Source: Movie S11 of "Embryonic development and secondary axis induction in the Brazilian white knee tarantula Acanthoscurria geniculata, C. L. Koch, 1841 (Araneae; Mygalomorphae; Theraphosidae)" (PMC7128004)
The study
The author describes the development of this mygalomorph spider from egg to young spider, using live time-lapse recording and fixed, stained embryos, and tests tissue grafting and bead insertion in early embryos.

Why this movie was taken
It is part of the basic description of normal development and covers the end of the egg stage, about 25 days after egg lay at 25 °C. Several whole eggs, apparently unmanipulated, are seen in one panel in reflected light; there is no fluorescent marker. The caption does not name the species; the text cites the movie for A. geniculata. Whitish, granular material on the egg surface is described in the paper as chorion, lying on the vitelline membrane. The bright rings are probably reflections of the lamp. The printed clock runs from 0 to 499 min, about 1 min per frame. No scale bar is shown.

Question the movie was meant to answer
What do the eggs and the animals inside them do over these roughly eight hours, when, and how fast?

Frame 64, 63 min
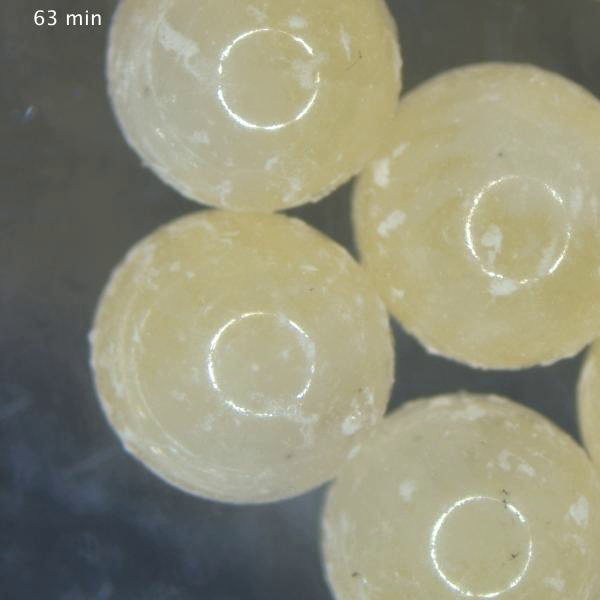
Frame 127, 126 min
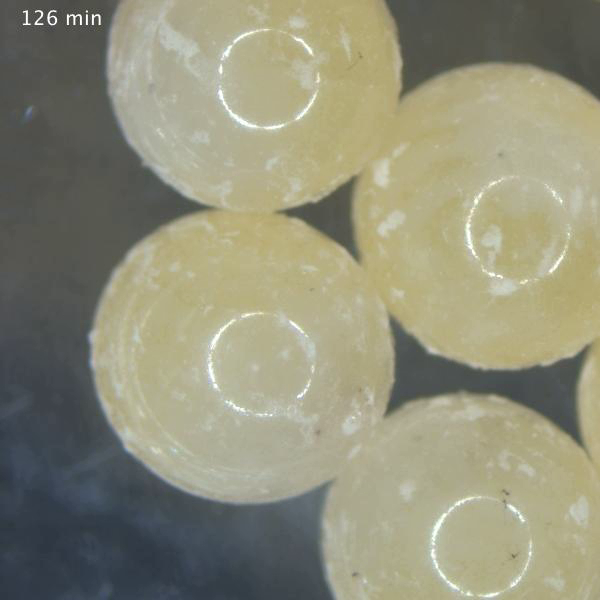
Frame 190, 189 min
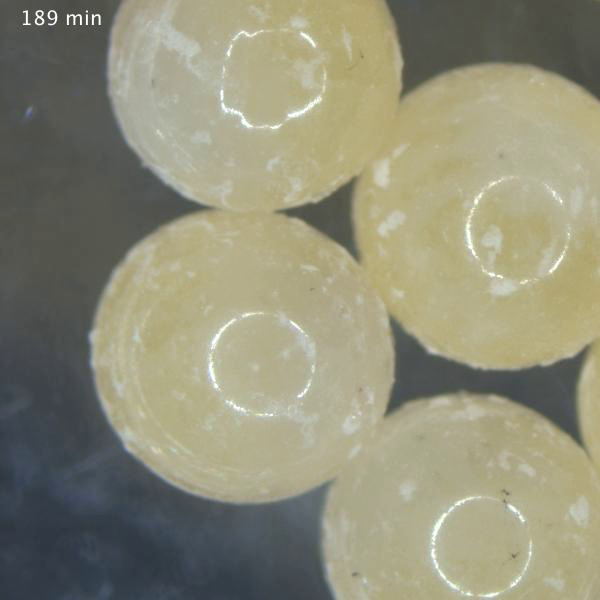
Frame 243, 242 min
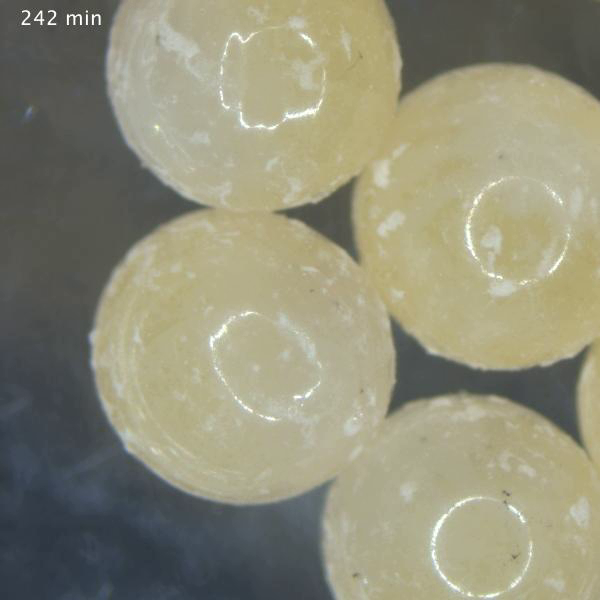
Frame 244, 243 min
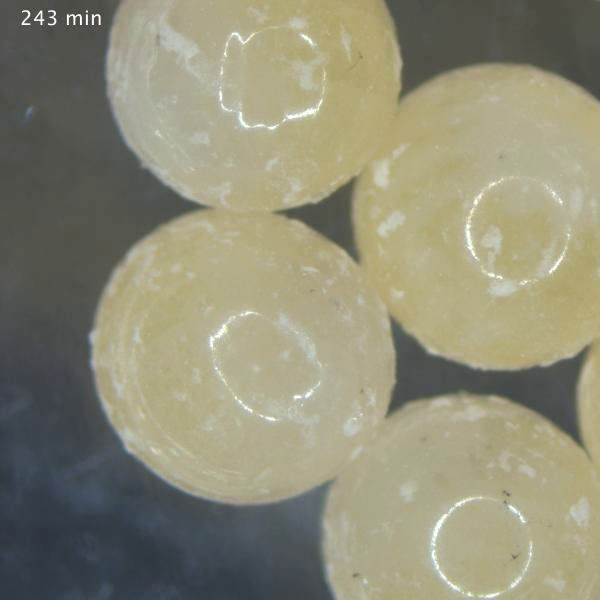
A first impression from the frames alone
The animal turns inside its fixed shell for hours and stops with a pigmented mark on the side that then opens. Frames: two marks and the yolk-rich zone travel the same way under stationary flakes, rest for over an hour, then travel again in the same direction until the main mark reaches the edge (about 299-301 min). The front end breaks out on that side at 307-308 min. Inference: the turn could place an egg tooth or cheliceral tip where the shell will open, or press it against a neighbour for support. It could equally just show that the animal has come loose from the membrane. The background does not mention such a rotation.

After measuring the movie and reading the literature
Tarantula turns inside its egg before hatching
In both tarantula eggs filmed up to hatching, the young spider first rolled inside its fixed shell and its egg tooth ended on the side where it then came out, a turn that the author's movie caption already reports.

What these movies cannot test comes first: the tear is never resolved and no egg was kept from turning, so whether an egg tooth opens the membrane, and whether the turn is needed, stays open.

The observation itself holds. In the lower-left egg a compact dark mark and the yolk-rich zone travel beneath chorion flakes that shift by at most 0.6 px up to frame 261. On a fitted sphere the mark covers a net 113 degrees in one sense, in steps: a burst at frames 50-64, near rest to frame 95, a main turn at frames 113-176, near rest at frames 200-260, and a last turn from about frame 270 that speeds up to 2 degrees per minute. Two neighbouring eggs change little by the same colour measure.

The mark is probably an egg tooth. A second mark leads it at 29-33 degrees; in Movie S10, where the author labels teeth and false pincers, tooth and cheliceral tip on one side are 33-34 degrees apart.

The mark is last seen at the upper edge at frame 301, and the front of the animal bulges out on that side at frames 308-309. 'Stops' is too strong, because the mark passes out of view. Movie S10, with one egg alone in the frame, repeats the pattern: a tooth moves about 55 degrees over 13 hours to the lower edge, where the outline bulges and the animal leaves. So 2 of 2 filmed hatchings agree, and a neighbour is not required. Movie S7 ends before hatching; two marks shift only 17 and 6.5 degrees net in about two days.

Several results limit the reading. The teeth sit on the front of the animal, so tooth and exit would agree even if the roll were only loosening and unfolding. In S10 the tooth first moved the other way. Folds form near the parked mark before the last turn, which would suit early piercing, but the upper egg wrinkles from about frame 150-160 and has not hatched at frame 500. The author found shed teeth at random positions.

The main point is not new. The S11 caption says that the embryo turns shortly before hatching and that this might perforate the membrane by the egg tooth. In Cupiennius, rupture invariably starts around the pedipalps, where the egg teeth sit. What remains new is measurement: the angle, the stepped course in one egg, and the tooth-exit agreement in two.

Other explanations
1. Whole-egg rolling, drift or focus: excluded before frame 270; flakes shift at most 0.6 px while the mark crosses over 100 px. Probability under 0.02.
2. A particle outside the animal in the perivitelline fluid: against it, the near-constant 29-33 deg spacing to the second mark and the yolk zone turning along. Probability 0.05.
3. The turn is only loosening and unfolding, and the front opens the membrane wherever it ends. The tooth sits on the front, so this predicts the same tooth-exit agreement; 2 of 2 agreements do not separate it from a positioning act. Not excluded; as the full account 0.45.
4. Pressing against a neighbouring egg: S10 shows one egg alone in the frame, and it turns and hatches (1 of 1), though it is glued to the dish and under oil (Methods). A neighbour is not needed; probability that it matters 0.05.
5. The membrane is pierced earlier, during the rest at frames 200-266, when the lamp ring deforms (about frames 216-226) and folds form near the parked mark (frames 262-283). Against: the upper egg wrinkles from about frame 150-160 and has not hatched by frame 500, so wrinkles do not show piercing. Probability 0.15.

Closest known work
PMC7128004 (source paper; opened in passages): the same event and the same proposed function in the S11 caption. Left as new: the angle, the stop-and-go course, and the tooth-exit agreement in 2 of 2 eggs.
PMC3141654 (Cupiennius salei staging; opened in passages): membrane rupture invariably starts around the pedipalps, likely from pressure of the egg teeth; an air space appears under the membranes shortly before hatching. Same: opening near the egg teeth. Differs: another spider group, and no turning in the passages read.
PMC7082966 (Parasteatoda review; opened in passages): eggs in oil fail to hatch; no turning in the passages read.
Seven searches gave no other open paper on such a turn by titles and openings; papers outside this collection were not searched.

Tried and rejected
The automatic S10 track lost the egg tooth after about frame 430 and was redone from seeds placed by eye. A ring-radius score for the upper egg was too noisy (rms 5.5-8.9 throughout), so its wrinkling is by eye; a later residual test shows strong ring changes from frame 150. The outline could not be measured at 80-95 deg in S11 where the upper egg touches. The fitted-axis turn of 151 deg depends on that fit and is not used. An S7 check by eye was replaced by tracking, which found small but real shifts where I had first written 'no comparable turn by eye'. Support from a neighbour was rejected as a requirement.

